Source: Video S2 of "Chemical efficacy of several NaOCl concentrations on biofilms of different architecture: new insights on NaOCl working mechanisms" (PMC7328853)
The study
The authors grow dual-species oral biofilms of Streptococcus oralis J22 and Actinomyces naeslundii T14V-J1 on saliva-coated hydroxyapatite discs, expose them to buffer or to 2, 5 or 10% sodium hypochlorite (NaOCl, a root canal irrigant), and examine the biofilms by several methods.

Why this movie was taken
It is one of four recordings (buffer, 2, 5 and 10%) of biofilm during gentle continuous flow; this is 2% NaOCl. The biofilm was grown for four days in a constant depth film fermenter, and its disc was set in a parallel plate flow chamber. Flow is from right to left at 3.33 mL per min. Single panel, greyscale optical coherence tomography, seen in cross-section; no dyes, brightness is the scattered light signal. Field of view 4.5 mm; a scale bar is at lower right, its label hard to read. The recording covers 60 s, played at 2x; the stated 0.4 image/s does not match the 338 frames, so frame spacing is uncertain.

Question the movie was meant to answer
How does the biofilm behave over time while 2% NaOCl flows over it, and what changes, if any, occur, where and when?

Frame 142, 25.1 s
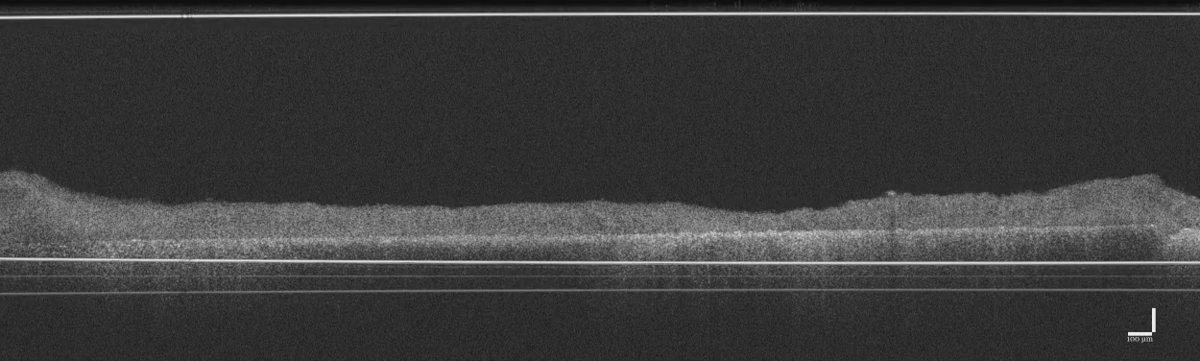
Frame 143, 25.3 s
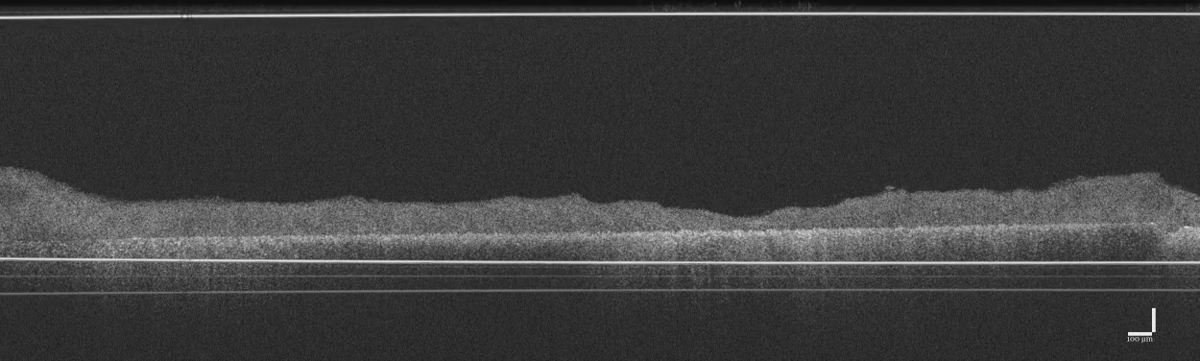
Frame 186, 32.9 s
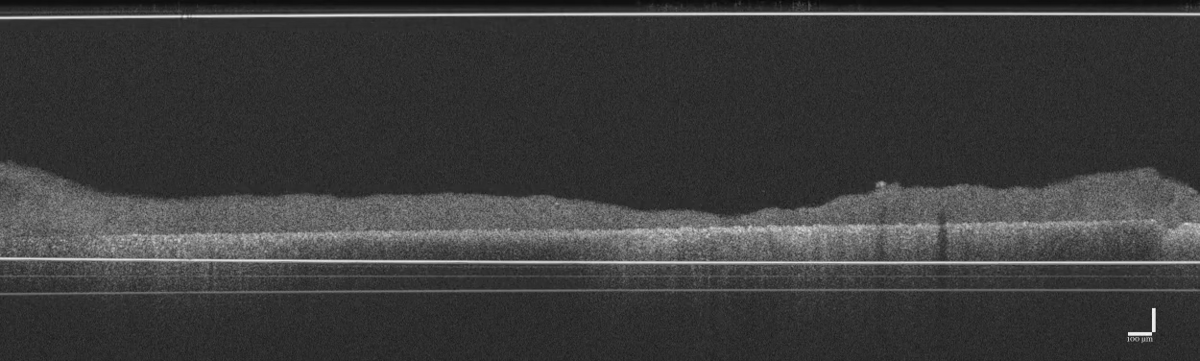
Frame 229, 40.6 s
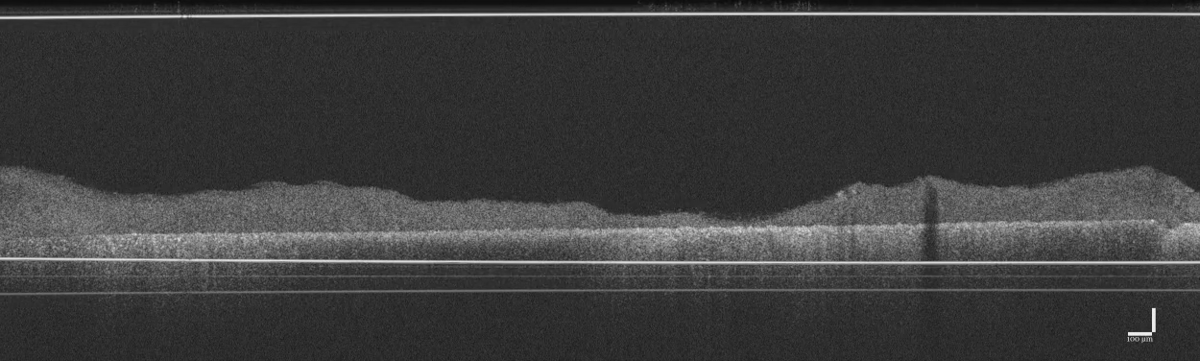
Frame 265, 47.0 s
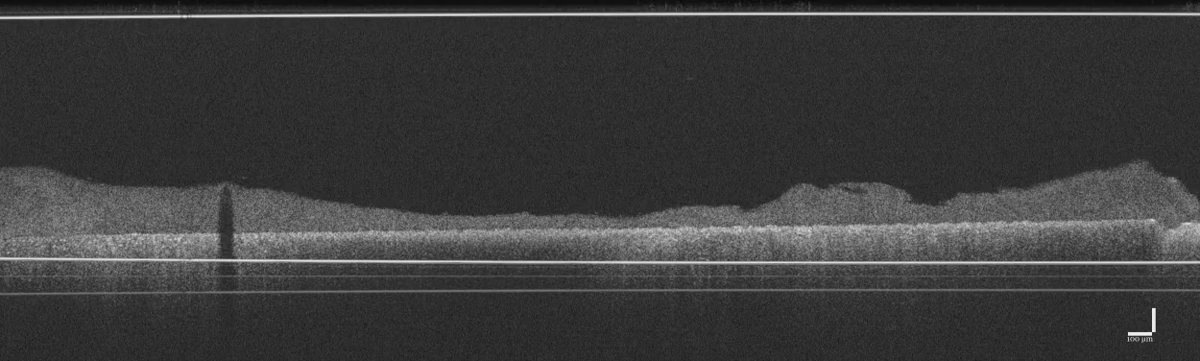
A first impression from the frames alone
The plateau breaks at or very near the place where the gas pocket had vented. Seen: the shadow and dome sit at one site from about 32.4 s to 43.6 s, drifting only slightly downstream. At 47.0 s the notch that cuts the plateau from the upstream biofilm lies, as nearly as I can judge from the contact sheets, at the same distance along the disc as the vanished dome. A dark cleft lies under the plateau surface a little downstream, about where the upper part of the vent scar would have been carried if the surface crept faster than the base. The cleft casts no clear shadow, unlike the gas pocket, so it is probably filled with fluid. Inference: the vent channel closed over but did not heal, and shear reopened it as a crack that set where the slab failed. This goes beyond the notes, which gave low confidence to gas aiding the failure. Limits: the break itself falls in the probable recording gap before 47.0 s, and this is one section through one sample.

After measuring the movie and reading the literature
Bleached biofilm breaks near, not at, gas vent
In one oral biofilm under flowing 2% bleach, a slab tore loose about 0.13 mm upstream of the spot where a gas pocket had escaped, near the edge of the swelling it had raised, and this closeness could well be chance because other gas vents were not followed by such a break.

A biofilm under flowing hypochlorite softens, makes gas and is sheared away. The question was whether the place where a gas pocket escaped became the place where a slab later tore off. The case against comes first: this is one break after one vent, its onset falls in a recording gap, and a notch followed near only 1 of 6 scorable vents across the movies (1 of 1 at 2%, 0 of 1 at 5%, 0 of 4 at 10%).

The events are real. A shadow appears near frame 180 at x=942, a dome rises, and the gas leaves at 246-247. The axis moved about 30 px (110 um) downstream first. The disc moved half a pixel or less. The surface then flattens with no detectable notch. After a discontinuity at 264/265, a notch spans 906-956 and a small dark cleft lies at 838-865.

In disc coordinates the notch overlaps the gas track, as reported. But the slab had already slid about 40 px when recording resumed. Adding this back puts its rear wall at 947-953, against the upstream wall at 947-956. The closed break is about 35 px (130 um) upstream of the vent axis, and the vent material rode away inside the slab. A shallow drop reaches further, to about 997. The notch covers the old vent because the slab moved off it.

The closed break does match the last upstream edge of the dome, 945-950. Whether gas stretched this rim is untested. Surface drift differed across the line after venting and not before, but windows further upstream drifted too, two windows fitted only at the search limit, and an earlier boundary lay near 1000. The cleft casts no shadow and so is not gas-like. It lies about 10 px downstream of the predicted vent scar; it may be that scar or a fold.

Three more results weaken a gas role. A random break on this plateau would fall this near the vent 34% of the time. At the earlier gap, smaller steps formed where no gas shadow had been. Notches near vents in 5% and 10% were no deeper than elsewhere, though live bubbles inflate that comparison in 10%. The buffer frames viewed show neither gas nor break.

PMC9325035 and the source already propose that bubbles lower coherence and promote cohesive failure. Only the position of this one break is new. Figs 1, 2 and 6 do not show it. Verdict: coincidence in place partly confirmed, vent-as-crack not supported, chance the leading reading.

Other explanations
1. Dome rim stretched or thinned by gas became the tear line (about 0.33). For: position match; over 249-264 features at 890-945 drifted 7-8 px and those at 940-1000 0-3 px, whereas before gas (145-172) windows from 820 to 1000 drifted 3-4 px together. Against: the strain evidence is weak and inconsistent. Windows at 990-1060, upstream of the break, drifted 5-7 px in 249-264; windows 880-930 and 900-950 fitted only at the search limit (-8 px); before gas a drift boundary lay near 1000 instead. 0 of 4 vents at 10% and 0 of 1 at 5% did the same.
2. First reader's version: vent channel reopened as the main crack (about 0.12). For: notch overlaps the gas track; first gas position only about 8 px from the break; an invisible slanted weak plane is possible. Against: vent material rides inside the slab, about 35 px from its rear wall; no notch in 248-264.
3. Cleft alone: vent scar reopened (about 0.35) or fold/strand roofing a surface dip (about 0.5). Specks at 886-893 in 248-250 and strands in 276-278 fit a fold; the overlap with the predicted scar fits the first.
4. Out-of-plane motion or unseen gas during the gap: not excludable. The front profile still matches to 1.3 px rms after the 40 px shift, favouring the same slab. A separate shadow at x about 222-237 in 262-266 shows that other gas was present downstream.
5. Drift artefact: excluded.

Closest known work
Nearest: PMC9325035 (opened in passages). Same group and biofilm type, real-time OCT under laminar 2% and 5% NaOCl; says bubbles disrupt structure and reduce coherence, and large ones lead to cohesive failure. What is left as new: only a slip-corrected position of one break against one earlier vent, and the negative count at other vents.
PMC7328853 (source, opened in passages): proposes bubble-aided cohesion failure; does not locate breaks relative to vents.
PMC5460265 (opened in passages): external air bubble leaves holes in P. aeruginosa biofilm where EPS is sparse; no bleach, no later slab failure.
PMC7328852 and PMC11225764: search openings only (2% NaOCl time and volume; microbial N2 bubbles in pores).

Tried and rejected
Speckle tracking of the upper plateau: correlations mostly 0.2-0.5 downstream of 950; deep rows only report the static disc. Decorrelation map: gradual loss, no sharp boundary at 950. First shadow-width threshold found nothing even for the visible shadow; replaced. First vent-flattening score was withdrawn as a clean negative: the x=705 vent scored 6-11 px, 8-px steps near 1000 and 1012 reached 10 against 11 for the real break, and some tracks sit beside shadows or passing bubbles. It was replaced by a three-frame persistent notch score with a window null; positive control 14 px at frame 265, 3 px before. That null includes live bubbles, which inflates it in 10%; frames 193-242 viewed directly show vents flattening without a slab break. Automatic tracking missed the 5% vent, whose position was set by eye. A 10% vent near x=1035 falls in the 242/243 gap and was not scored.

